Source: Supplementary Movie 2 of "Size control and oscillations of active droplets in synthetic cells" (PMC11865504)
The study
The authors make coacervate droplets from a peptide and a polyanion (PSS, polystyrene sulfonate) as a model for membraneless organelles. A carbodiimide fuel (DIC) activates the peptide so that it can form droplets with PSS; the activated peptide reverts by hydrolysis, with a half-life of about a minute. There are no living cells in the sample.

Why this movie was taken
To look at fuelled droplets in a bulk layer, outside the confinement of a synthetic cell and without a gel. The sample is 14 mM peptide, 15 mM PSS and 0.2 µM sulforhodamine B in 200 mM MES buffer, pH 5.3, covered by a layer of DIC. Sulforhodamine B is the droplet dye (magenta on black). Single panel; each frame is a projection of a confocal Z-stack, seen in XY. The printed clock runs from 00:00 to 00:09 min, most likely hours:minutes, so about 9 min over 41 frames (roughly 13 s apart, calculated, not stated). Scale bar 10 µm.

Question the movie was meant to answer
How do the number, size and shape of the droplets change over time, across the field and for individual droplets followed from frame to frame?

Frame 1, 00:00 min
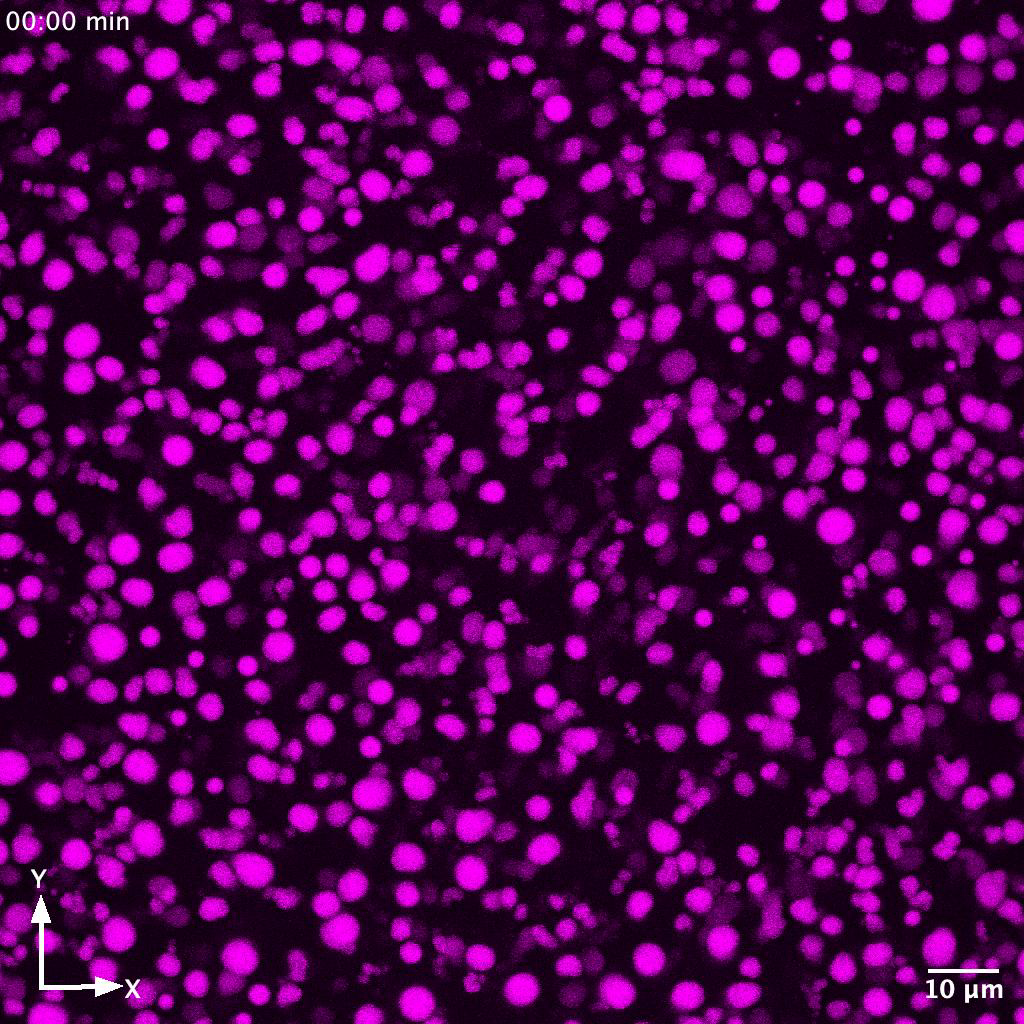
This cell-free system models a membraneless organelle, a compartment held together by weak molecular attraction and sustained by chemical turnover. DIC activates the peptide; in related peptides this removes negative charge from carboxylates, so the more cationic peptide binds polyanionic PSS and the two condense into a coacervate. Hydrolysis reverses activation with a half-life of about a minute, so droplets persist only while peptide is reactivated. The overlying DIC layer probably acts as a reservoir, dissolving gradually into the buffer. With no membrane or gel to hold them apart, droplets can drift, sink, collide and fuse; they may also exchange material through solution. The movie asks how these processes change droplet number, size and shape.

Phase separation is already well advanced at clock zero, which need not be the moment of fuelling. Hundreds of separate droplets fill the field, mostly about 2–5 µm across with some smaller, and sulforhodamine B is concentrated in them over a dark dilute phase. Many are round, as surface tension would make a liquid. Others form pairs, lobed clusters or elongated bodies, possibly fusing droplets, although Z-projection can overlay droplets at different depths and drift during the stack can smear them. The population looks young and crowded, with much room to coarsen.

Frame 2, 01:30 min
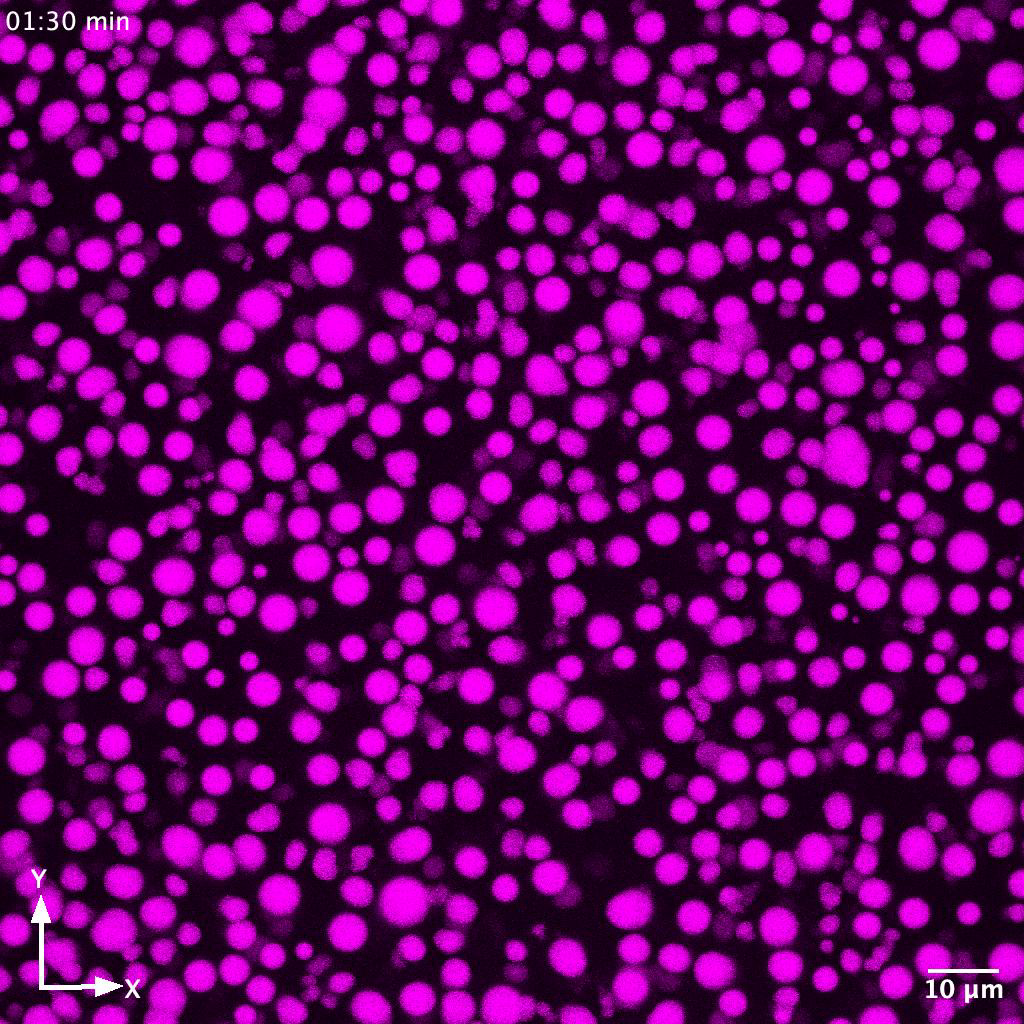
The droplets are coarsening while fuel still sustains them. Over 90 s, longer than the activated peptide's half-life, they have grown rather than shrunk, so DIC is probably re-activating peptide at least as fast as hydrolysis removes it. The median droplet has widened from about 2.9 to 3.7 µm and the largest single ones reach about 6 µm, while the smallest and faintest have become scarcer.

The growth comes mainly from added material. The droplet count stays near 620 while the field they cover rises from 22 to 34% and their summed volume, if spherical, roughly doubles. Fusion alone would lower the count and conserve volume, so peptide and PSS must be arriving, either by condensation of newly activated peptide or by droplets sinking into the imaged layer. Some fusion may be masked by such arrivals: an irregular, lobed body right of centre could be a merger in progress or overlapping droplets.

Most droplets are now round and separate, as expected of liquids relaxing under surface tension; slower drift would also reduce smearing. Positions have changed too much to match most individual droplets across this gap.

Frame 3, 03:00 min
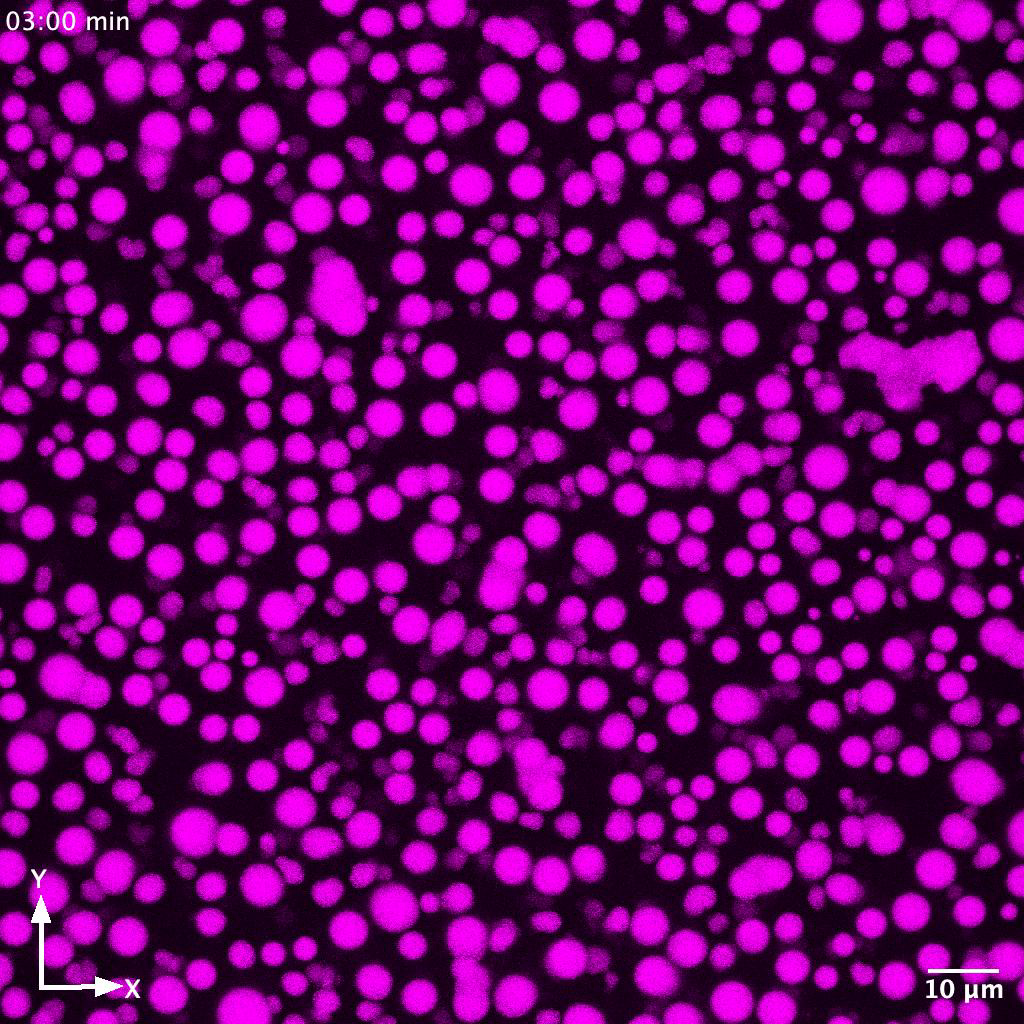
The droplets are still growing and merging, and many have now stopped moving, so individuals can be followed. These have probably settled on the chamber floor. Small settled ones, below about 4 µm, typically widened by 0.7 µm without visible sideways contact, whereas those of 4–6 µm hardly changed on average. Fresh peptide–PSS condensing onto the small ones would explain this, as would fusion with droplets landing from above, which the Z-projection cannot exclude.

Fusion is clearer elsewhere. Two neighbouring droplets in the upper left, about 6.5 and 6 µm wide, are replaced by one elongated body, about 7 × 11 µm, lying between their former sites. The earlier lobed body right of centre is gone, and a round droplet about 6 µm wide lies close by, consistent with a merger relaxing under surface tension. Nearby, a ragged, sharply outlined body about 19 µm across covers the sites of several separate droplets. They have probably merged and spread over the floor instead of rounding up, although an aggregate that sank into place would look the same.

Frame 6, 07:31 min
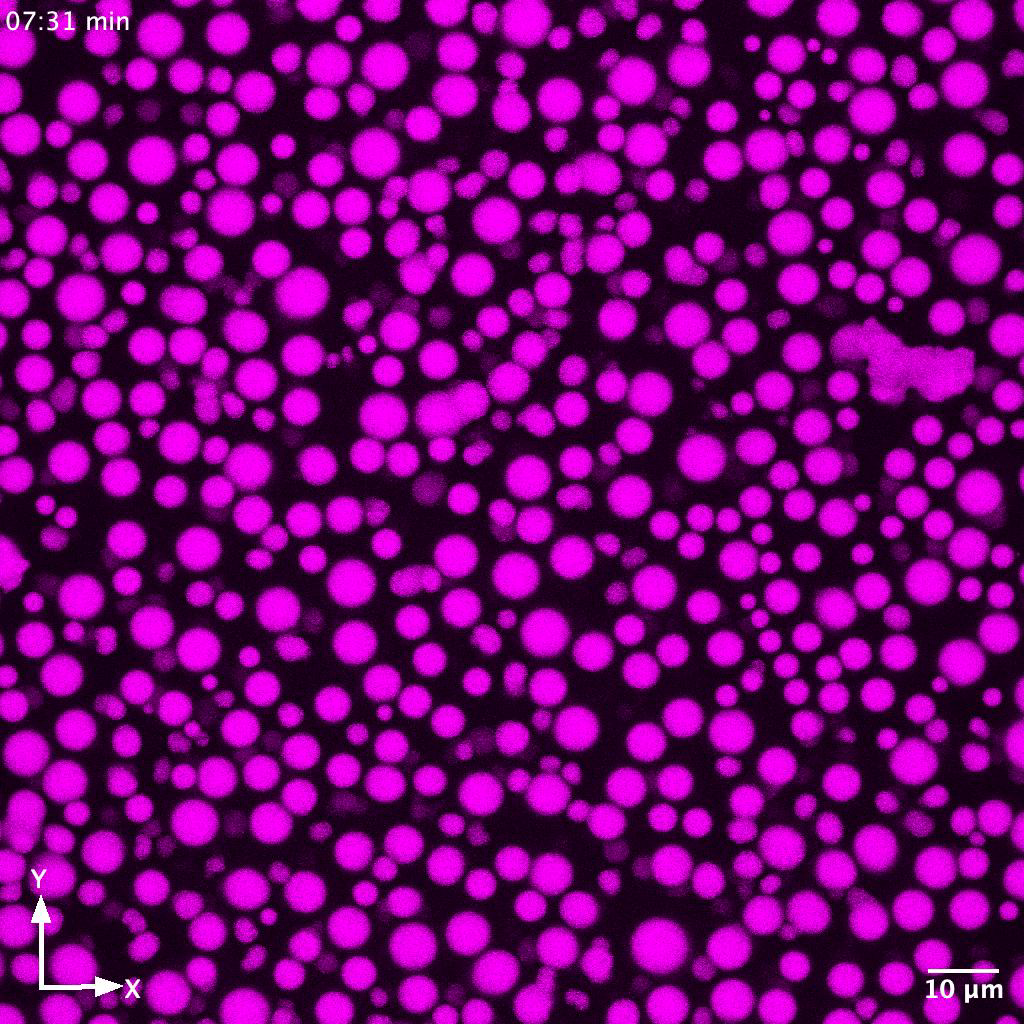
Growth continues more slowly than in the first minutes, while fusion begins to thin the population. Between 03:00 and 07:31 the count falls from about 600 to 560 and the covered field rises only from 36 to 40%. Among settled droplets of 4–6 µm, more than half widened by over 0.3 µm and about a fifth narrowed; smaller ones gained about 1 µm. Activation therefore probably still outpaces hydrolysis, although exchange through solution could also feed some droplets at others' expense. Large droplets are commoner, the biggest about 8 µm, and fewer blurred bodies remain. Small droplets persist, perhaps newly formed or arriving from above.

The elongated upper-left body was replaced within 90 s by a round droplet about 7 µm wide, whose volume matches the two it came from, consistent with liquid fusion and relaxation. A lobed body near the centre could be another merger, or overlap.

The 19 µm ragged body has stayed near one place for 4.5 min without rounding, so it is either liquid pinned where it wets the surface or a solid-like aggregate.

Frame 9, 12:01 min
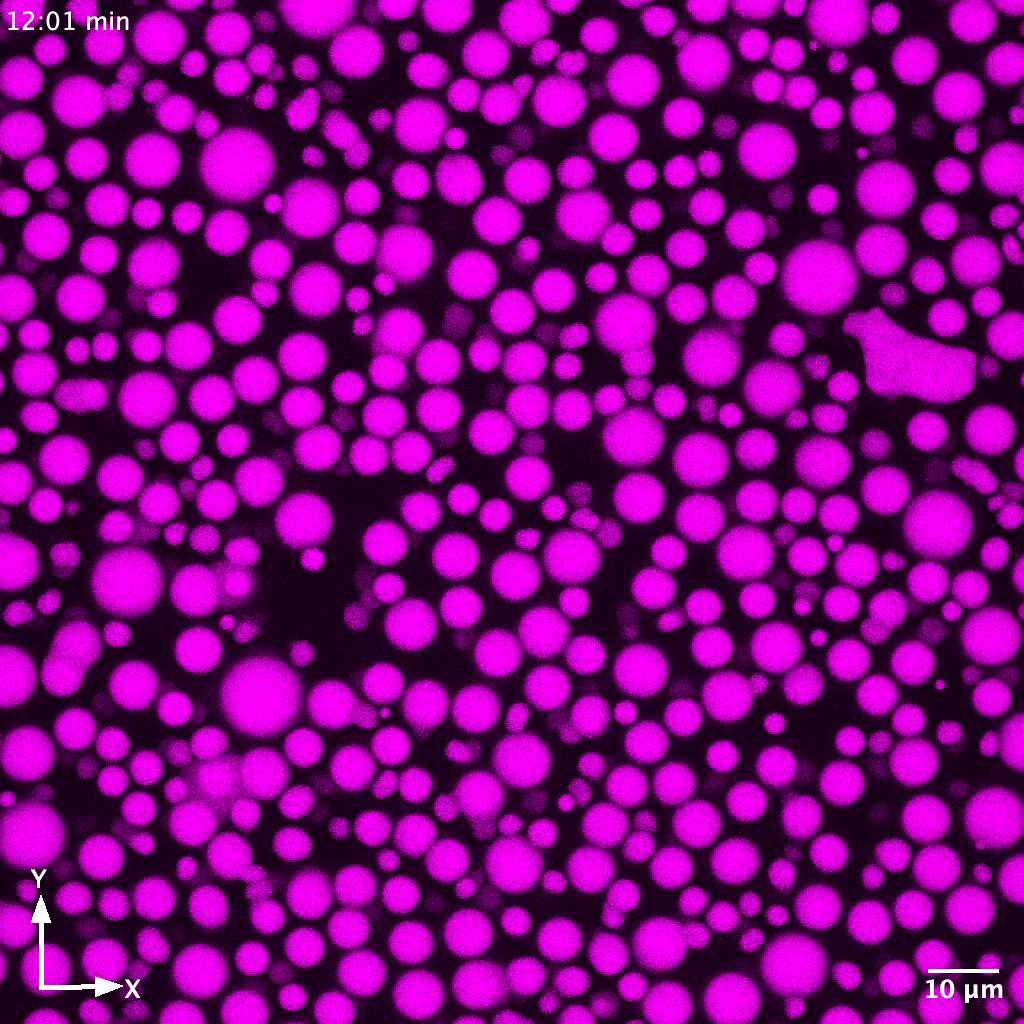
Fusion has now become visibly cooperative, building droplets much larger than their neighbours. The biggest reach about 10–11 µm, against 8 µm before, while the count has fallen from about 560 to 465 and dark gaps have opened. Left of centre, a cluster of settled droplets disappeared within the last 90 s, leaving a cleared patch bordered by a new 11 µm droplet. The neighbours probably merged in a chain, the fusing mass touching and absorbing droplets in its path: five of those lost, 5.5–7 µm wide, would supply the new volume, though some may have drifted away. Toward the left edge, an elongated body was replaced by a round 10 µm droplet within 90 s, so even large droplets still relax like liquids.

Growth without contact also continues. About three quarters of the settled 4–6 µm droplets widened, typically by 0.9 µm in 4.5 min, and the covered field rose from 40 to 47%. Fuel therefore probably still sustains net growth, with small fusions or exchange through solution contributing.

The ragged body has gained a smooth outline without rounding. Its edge can evidently flow, so slow liquid pinned to the surface fits better than a solid aggregate.

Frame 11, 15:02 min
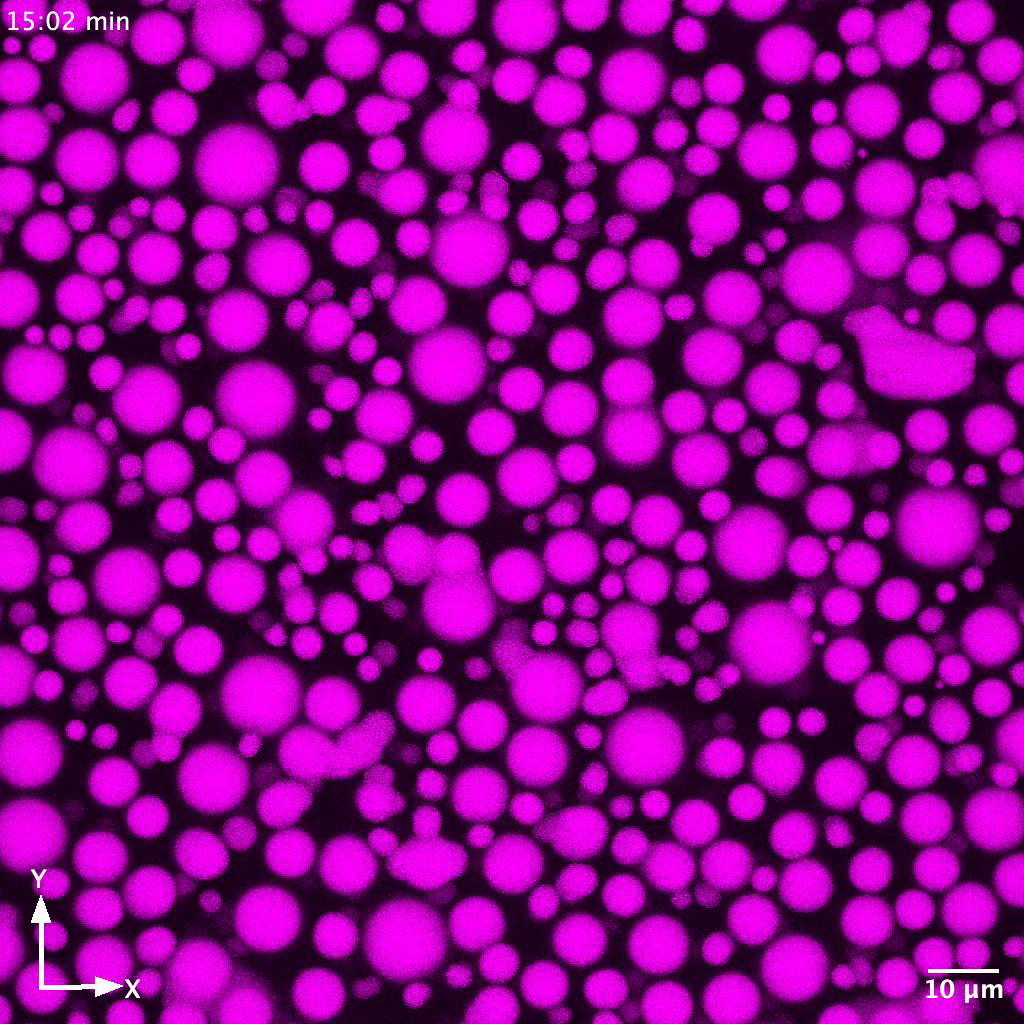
Fusion builds the largest droplets, while smaller ones go on growing where they sit. More than ten droplets now reach 10–11.5 µm, against about four before. One, left of centre, formed within the last 90 s where four or so 6–7 µm neighbours vanished; their summed volume, if spherical, roughly matches an 11 µm droplet, which supports chain merging. Above centre, an elongated body was replaced by a round droplet almost 11 µm wide in the same time, so large mergers still relax as liquids.

Growth without visible contact now depends on size. In these 3 min, settled droplets of 4–6 µm typically gained about 0.6 µm and those of 6–8 µm about 0.3 µm, while the few undisturbed 10–12 µm ones, including the 11 µm one seen earlier, kept their width. The covered field has risen from 47 to 54%, so activation probably still exceeds hydrolysis overall. A droplet toward the right edge that grew from about 9.5 to 11 µm more likely absorbed neighbours.

The cleared patch has refilled with mostly small droplets, either sinking from above or newly condensed. The ragged body still has not rounded, consistent with surface pinning.

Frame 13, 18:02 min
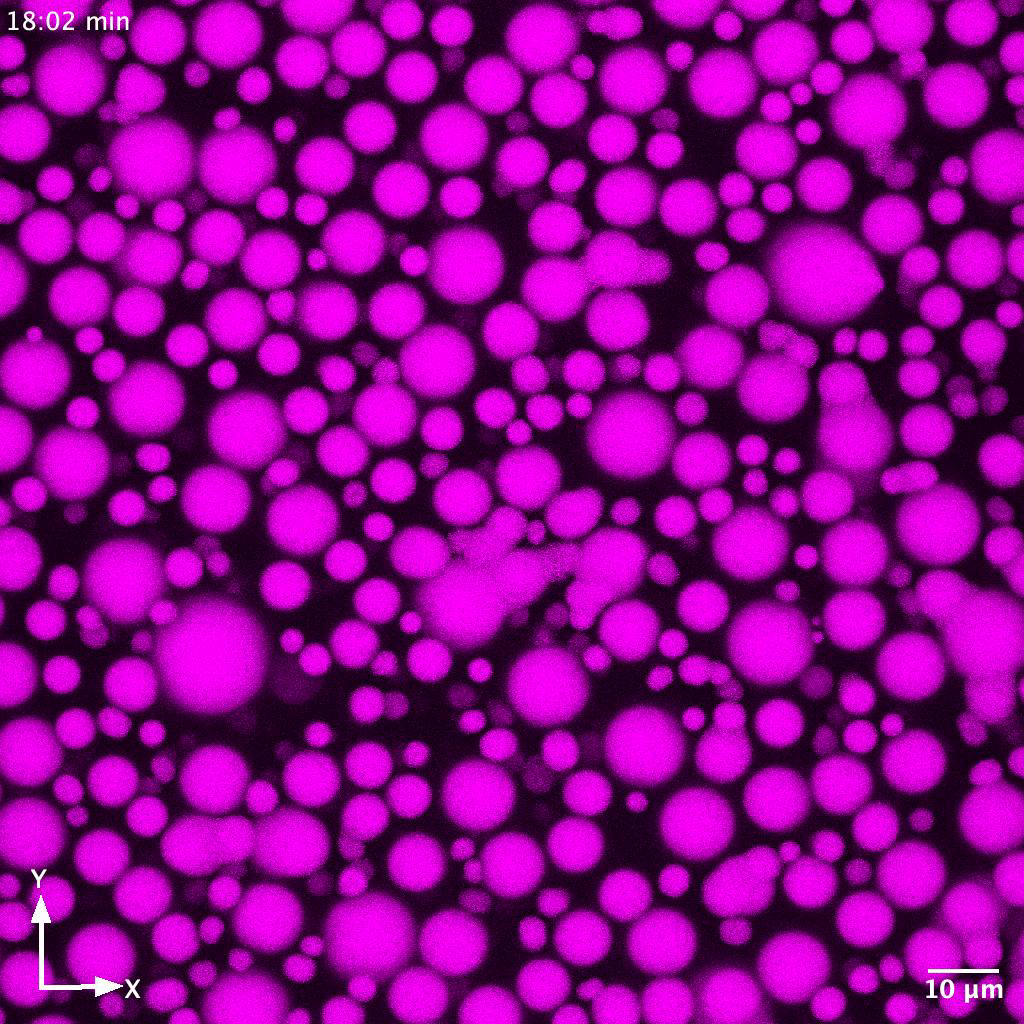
Fusion now brings in even the most stubborn material, and the largest droplets jump from about 11 to 15–16 µm. Within the first 90 s the ragged body vanished, and its 10 µm neighbour became a single body almost 15 µm across. The neighbour probably absorbed it, so it was mobile peptide–PSS liquid; if it alone supplied the gain, it was several micrometres thick rather than a thin film. The merged droplet still tapers toward the former site after another 90 s, perhaps because its edge is pinned to the surface.

In the second 90 s, a row of droplets left of centre, the largest 9–11 µm, disappeared along with smaller neighbours, and a round 16 µm droplet appeared alongside. Their combined volumes, if spherical, roughly match, supporting chain merging. A lobed mass near the centre may be another chain in progress, though Z-projection could overlay moving droplets.

Most settled droplets of 4–10 µm widened, typically by about 0.7 µm in 3 min, while those above 10 µm kept their width. Supply of activated peptide therefore probably still exceeds hydrolysis for all but the largest droplets.

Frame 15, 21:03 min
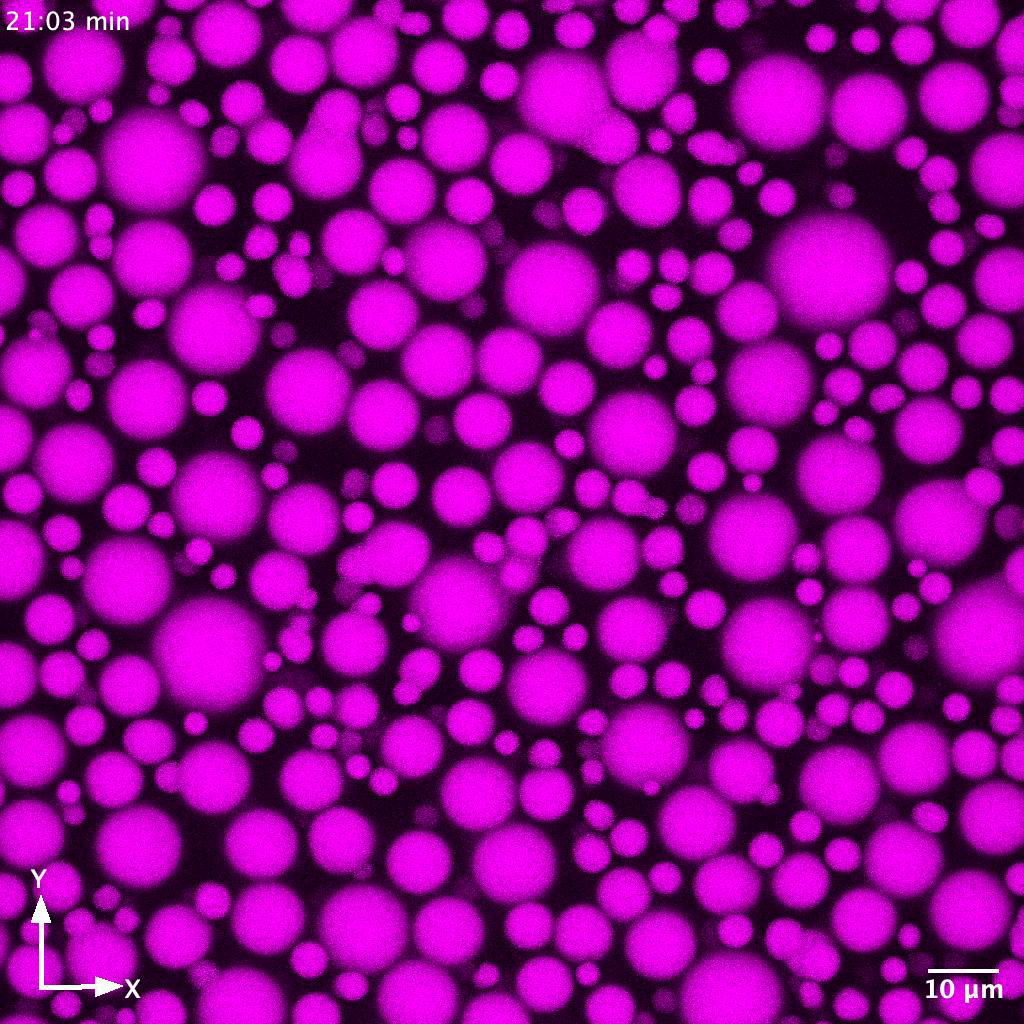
Fusion continues to coarsen the droplets, and the most persistent misshapen one now looks round from above. The body at upper right kept its taper for the first 90 s, then widened from about 14 to 16 µm and became nearly round as two 8–9 µm neighbours vanished and a dark gap opened beside it. Their volumes, if spherical, account for the gain. Surface tension may have freed an edge pinned to the floor, or the added liquid may simply bulge out over a tip that is still pinned beneath.

In the same 90 s, an 11 µm droplet at upper left disappeared and its 11.5 µm neighbour widened to about 14 µm without moving. Volumes roughly match, so one droplet may be held by the surface while absorbing a mobile one.

The lobed central mass became at least two separate round droplets, about 13 and 10 µm wide, so it was not one complete chain merger and partly reflected moving, overlapping droplets.

Undisturbed droplets of 4–10 µm mostly still widened, by 0.6 µm or more in 3 min. The 16 µm droplet at left, by contrast, narrowed very slightly. Fuel still supports growth, but apparently less so in large droplets.

